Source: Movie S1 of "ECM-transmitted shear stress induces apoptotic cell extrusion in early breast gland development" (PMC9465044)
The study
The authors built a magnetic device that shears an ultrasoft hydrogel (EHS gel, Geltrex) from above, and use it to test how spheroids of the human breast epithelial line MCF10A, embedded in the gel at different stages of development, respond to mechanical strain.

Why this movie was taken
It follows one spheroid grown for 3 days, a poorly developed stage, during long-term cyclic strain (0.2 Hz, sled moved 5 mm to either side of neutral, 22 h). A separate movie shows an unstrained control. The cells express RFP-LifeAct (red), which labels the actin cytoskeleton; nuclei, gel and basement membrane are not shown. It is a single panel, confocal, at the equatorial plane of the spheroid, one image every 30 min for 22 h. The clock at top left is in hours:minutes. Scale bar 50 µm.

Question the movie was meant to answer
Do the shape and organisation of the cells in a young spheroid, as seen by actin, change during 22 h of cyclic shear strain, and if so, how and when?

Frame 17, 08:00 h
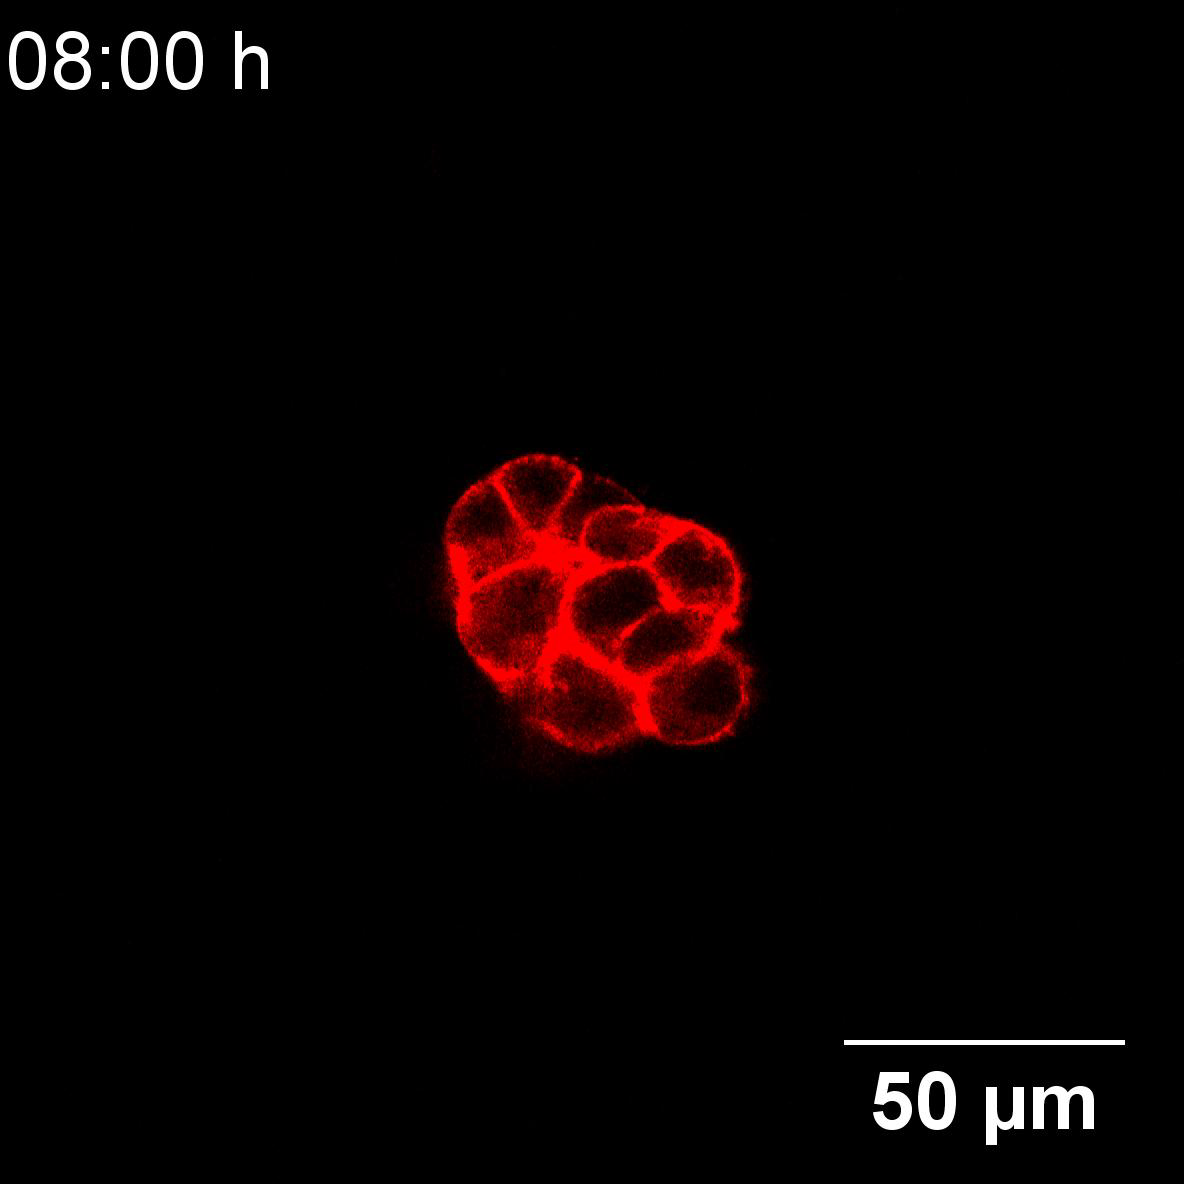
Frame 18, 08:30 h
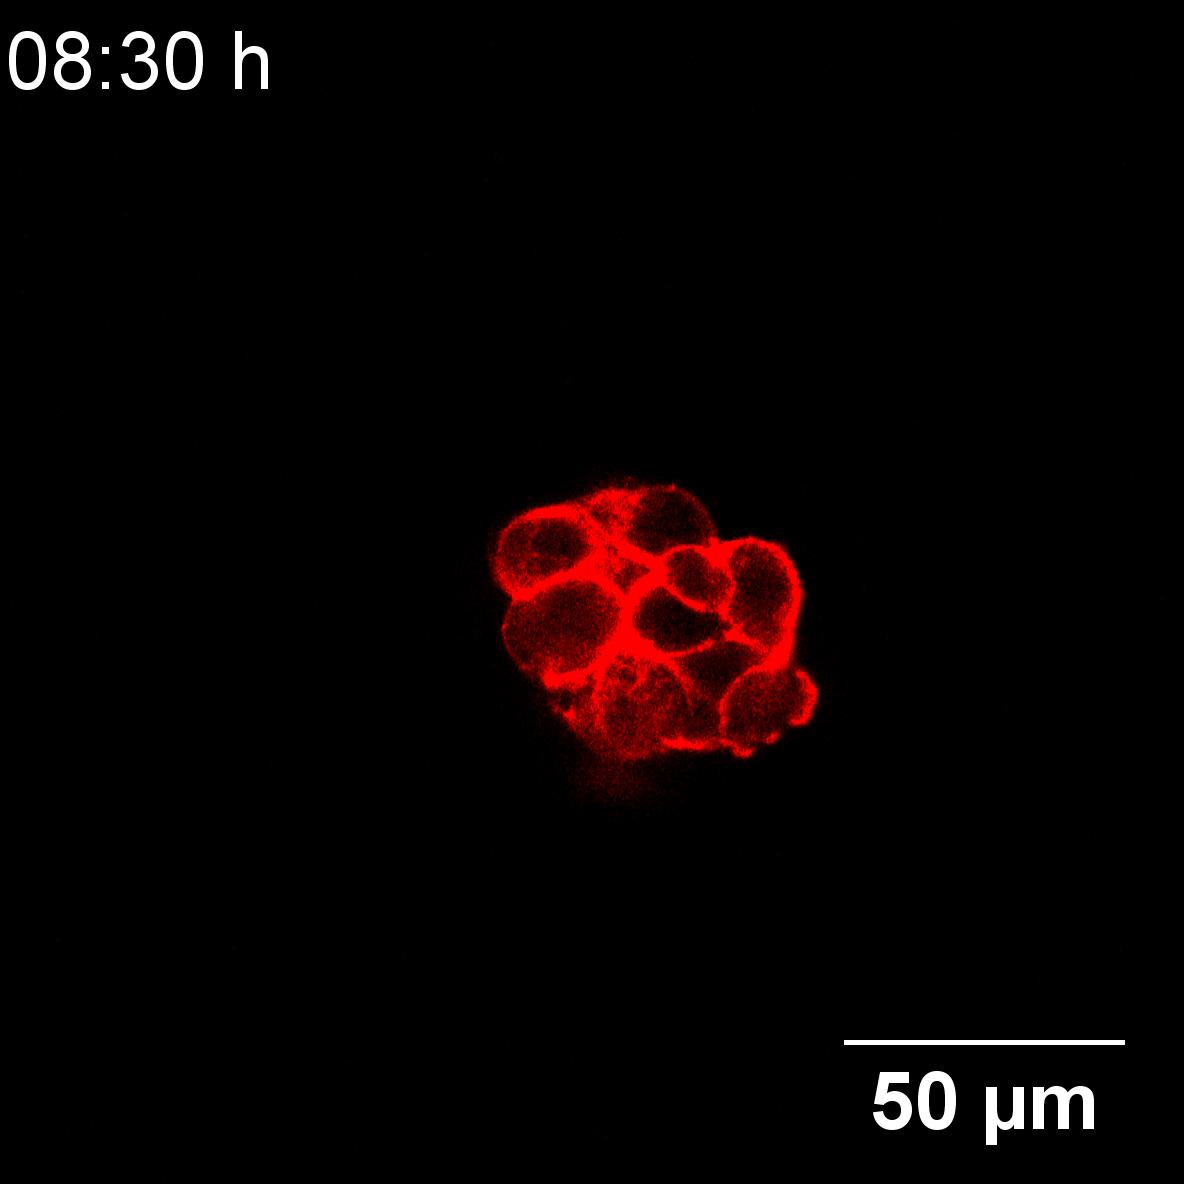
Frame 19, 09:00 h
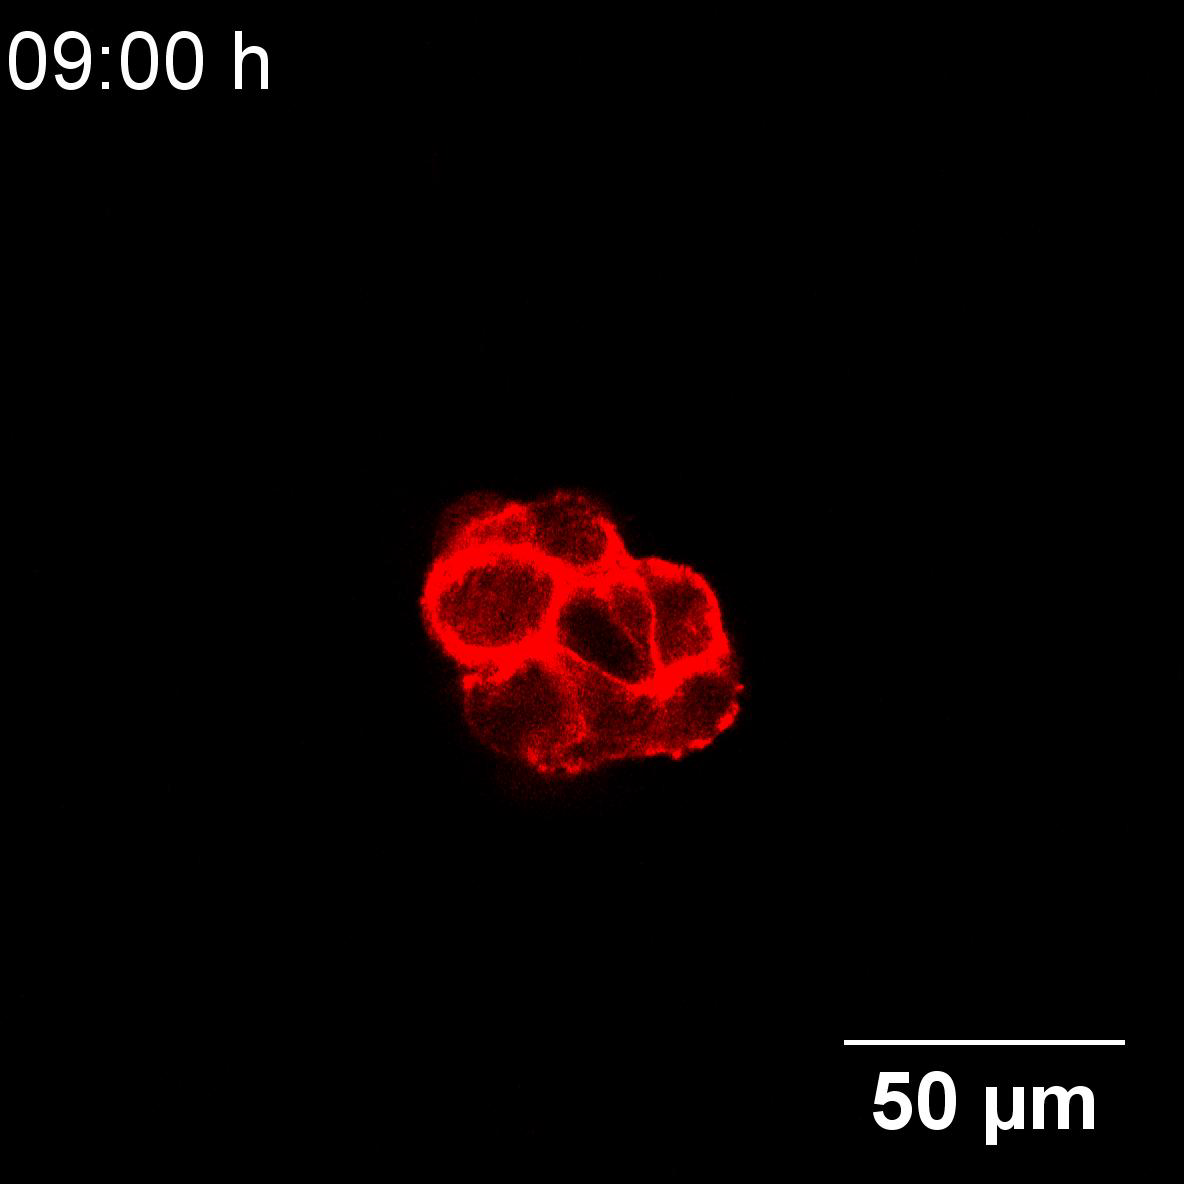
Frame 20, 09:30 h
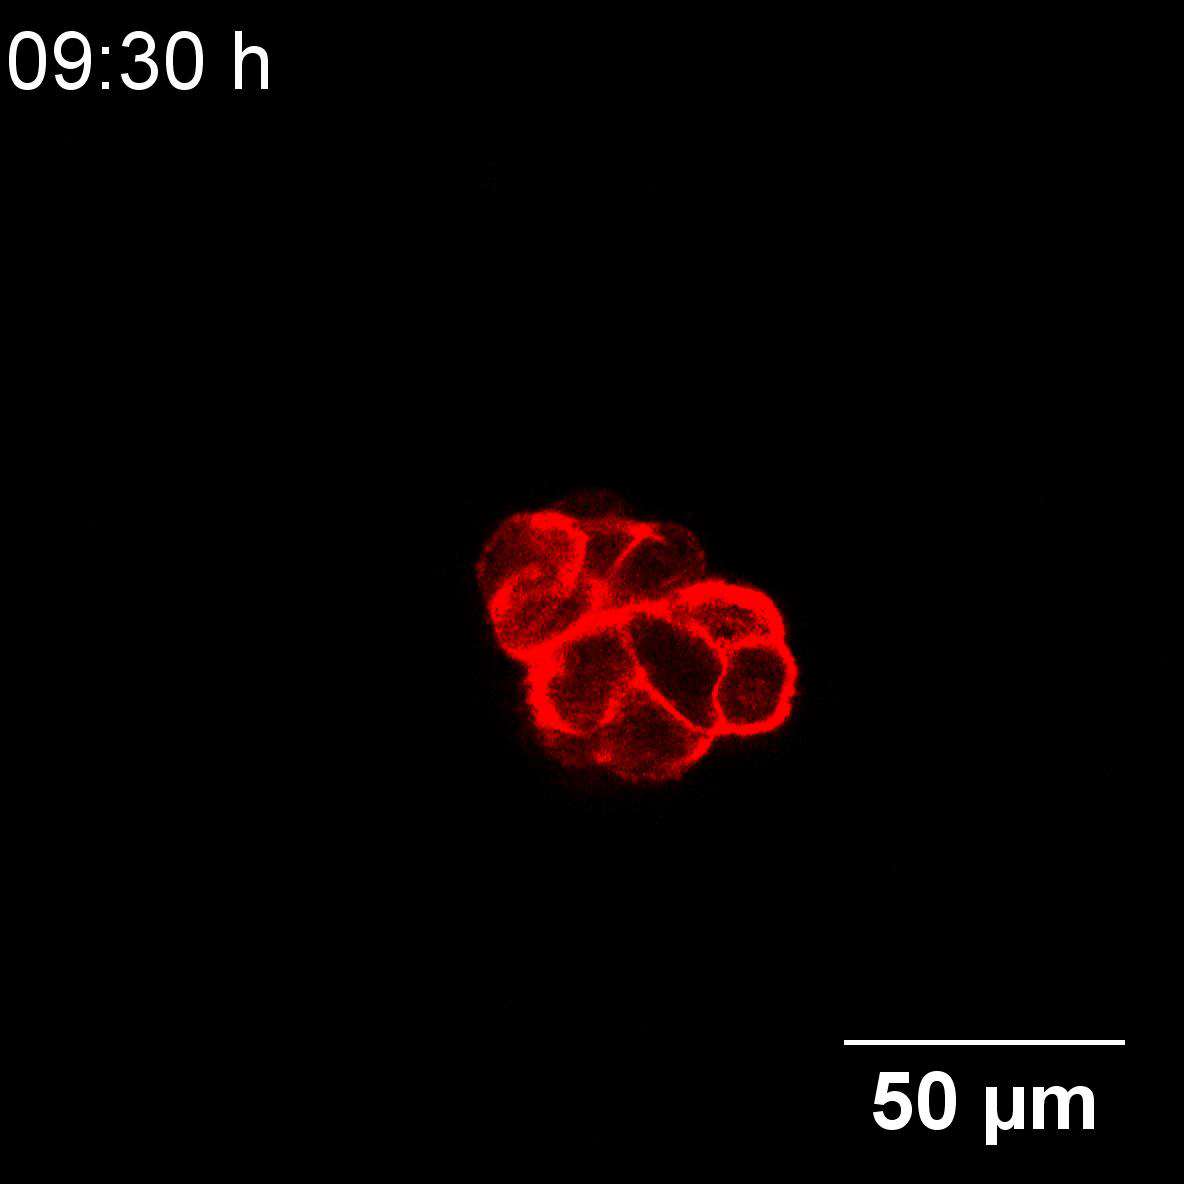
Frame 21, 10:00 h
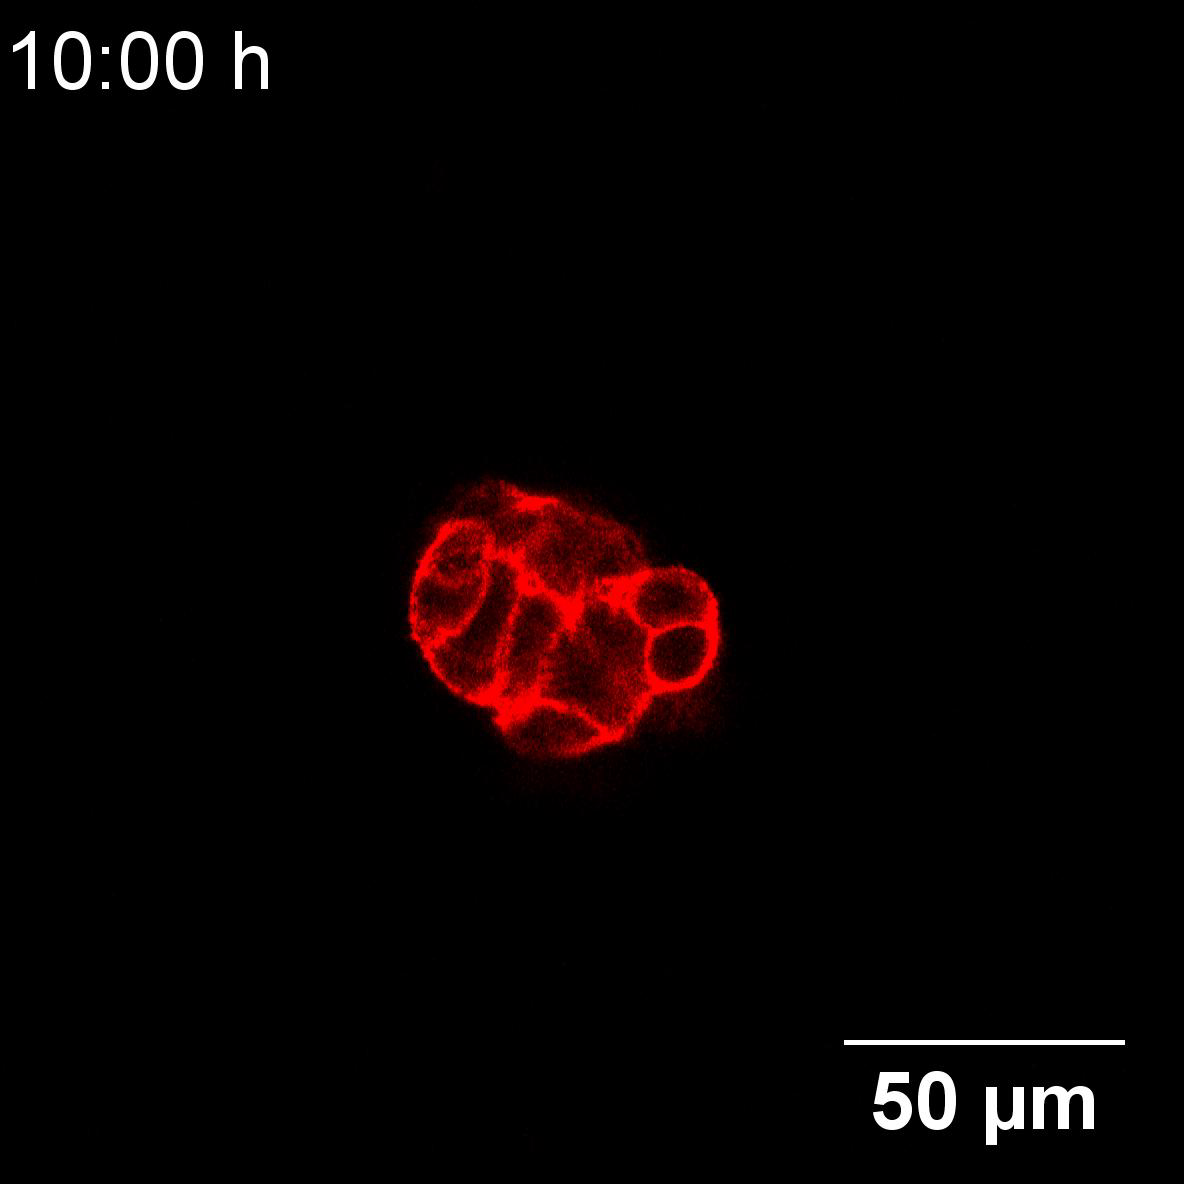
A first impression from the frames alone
Bulging, blebbing and exit recur on one side although the cells rotate. The same gel-facing side carries a rounded lobe at 07:30–08:00, an actin cap and knobs at 08:30–09:00, two lobes at 10:30, the exiting pair at 11:30, the dense mass at 16:30 and a thick-ringed bulge at 19:00–19:30. Since cells turn past this position, the site may be set by the surroundings: a softer gel patch, a basement-membrane gap or the shear direction. Lobes also appear at the opposite end at 12:00, so the preference is incomplete; two opposed sites along one axis would suggest alignment with shear. The shear direction in the image is not given.

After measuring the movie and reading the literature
Strained breast spheroid bulges at two ends
In the one strained spheroid filmed, a bulge stays for 3.5 hours on the side where two cells then leave, but a nearly equal bulge sits at the opposite end, and whether the gel, the shear or the cells themselves set the place cannot be told from this movie.

The decisive tests for a site set by the surroundings, a map of gel or basement membrane here and exit angles in many spheroids, cannot be run: there is one strained movie, with actin only.

What is seen. Until 06:00 the outline has no preferred direction. It then lengthens, and in 8 of 8 frames from 07:30 to 11:00 a lobe projects 5-7 um at lower right, 320-335 degrees, ending as the pair that leaves at 11:30. The dense mass at 16:30, one event, lies in line with the departed pair. So the first reader's bulge is real and stays put.

It is not one-sided. In the same 8 of 8 frames an opposite lobe stands out by 3-6 um. The lower-right lobe is larger each time, but by only 0.1-2.4 um. A round cell also stands clear at the opposite end at 12:00 and blurs by 13:00.

Do cells turn past the site? Partly. Measured in the interior only, cells turned about 33 degrees clockwise from 07:30 to 09:00 while the lobe moved 10 the other way, and 27 degrees at 10:30-11:00. That favours the first reader. Against it, when the lobe took its place at 07:00-07:30 the outline turned in the same sense as the cells, several later steps are at chance, and a broader measure gave smaller turns. Cells cannot be followed at 30-minute spacing in one plane.

The unstrained control never loses a cell, yet shows a lower-right lobe at 06:00 that is drawn back and a similar two-ended shape at 19:00-21:00. Such bulging is therefore not special to strain.

The shear direction is recoverable. The paper puts sled motion along image x, and the strained movie jitters 8.5 um in x but 1.9 in y. If the mounting was the same, the lobe axis is 21-27 degrees from shear: neither along nor across it. Directional statistics are fragile (p=0.03-0.13). Lobe angle does not follow the x position (rho=0.04, n=8), so scan distortion is unlikely.

My best reading, inferred, is one drawn-out exit from a two-lobed spheroid. A local weak spot stays possible, but the body shifts 31 um in the frame with no gel marker. The source paper shows the exit (Fig 6A) without angle analysis in the passages read; its other strained spheroids show no common side. The nearest outside work, local basement-membrane breach on stiff substrates (PMC8070162), differs in cause. Interest is low.

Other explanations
(a) Fixed weak spot in gel or basement membrane (about 20%). For: lobe angle held within 15 deg for 3.5 h, 8 of 8 frames; partial decoupling from interior turning; later mass at the same angle. Against: an opposite lobe in 8 of 8 frames; outline turned with the cells at 15->16; no gel or laminin signal; the body shifts about 31 um down the frame, so no site can be defined in gel coordinates. Day-4 basement membrane in Fig 5A looks like a thin closed ring, but it is another, unstrained, fixed spheroid.
(b) Poles set by the shear direction (about 12%). The paper puts sled motion along image x, and x-dominated jitter fits (same mounting is inferred). The lobe axis, 153-159 deg, is 21-27 deg off: neither along nor across. n=1, and the unstrained control takes a similar shape axis late.
(c) Focus or acquisition effect (about 10%). In-plane area and sharpness fall; one plane hides lobes above and below. Against: lobe angle is unrelated to x position, rho=0.04, n=8. It cannot create the exit.

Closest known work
Nearest: PMC9465044 (source, opened): same exit; no site or angle analysis. Left as new: only the description that the exit lobe had an opposite partner at 21-27 deg to the shear axis, in 1 spheroid.
PMC8070162 (passages opened): MCF10A acini on stiff substrates: confined cell motion, local basement-membrane disruption, then transmigration. Same idea of local exit; there the site is the substrate contact, cells disseminate, and there is no cyclic shear.
PMC8394122 (passages opened): local disruption at the acinus-substrate contact; same difference.
PMC3248423 (passages opened): dynamic shear makes single mitotic cells elongate perpendicular to the shear; same kind of load, but this lobe axis is not perpendicular.
PMC7810754 (abstract opening only): actin in neighbours during apoptotic extrusion; no spheroid site.
Nothing on repeated exit at a fixed spheroid site under shear was found in 9 searches of the open collection.

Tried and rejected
First-harmonic test of one-sidedness: centring on the centroid removes it. First rotation run gave no output; rerun with null and a recovered 40-deg positive control; then repeated on the interior only, which gave larger turns and made me withdraw the earlier statement that turning was not shown. Bright-spot angle as an event marker: scattered, used only for the 16:30 mass. The late lower-right excess of 21.5 um is the detached pair and is not counted. Scan-phase distortion as cause of the lobe: no relation. Control frame 30 is blank and was dropped.

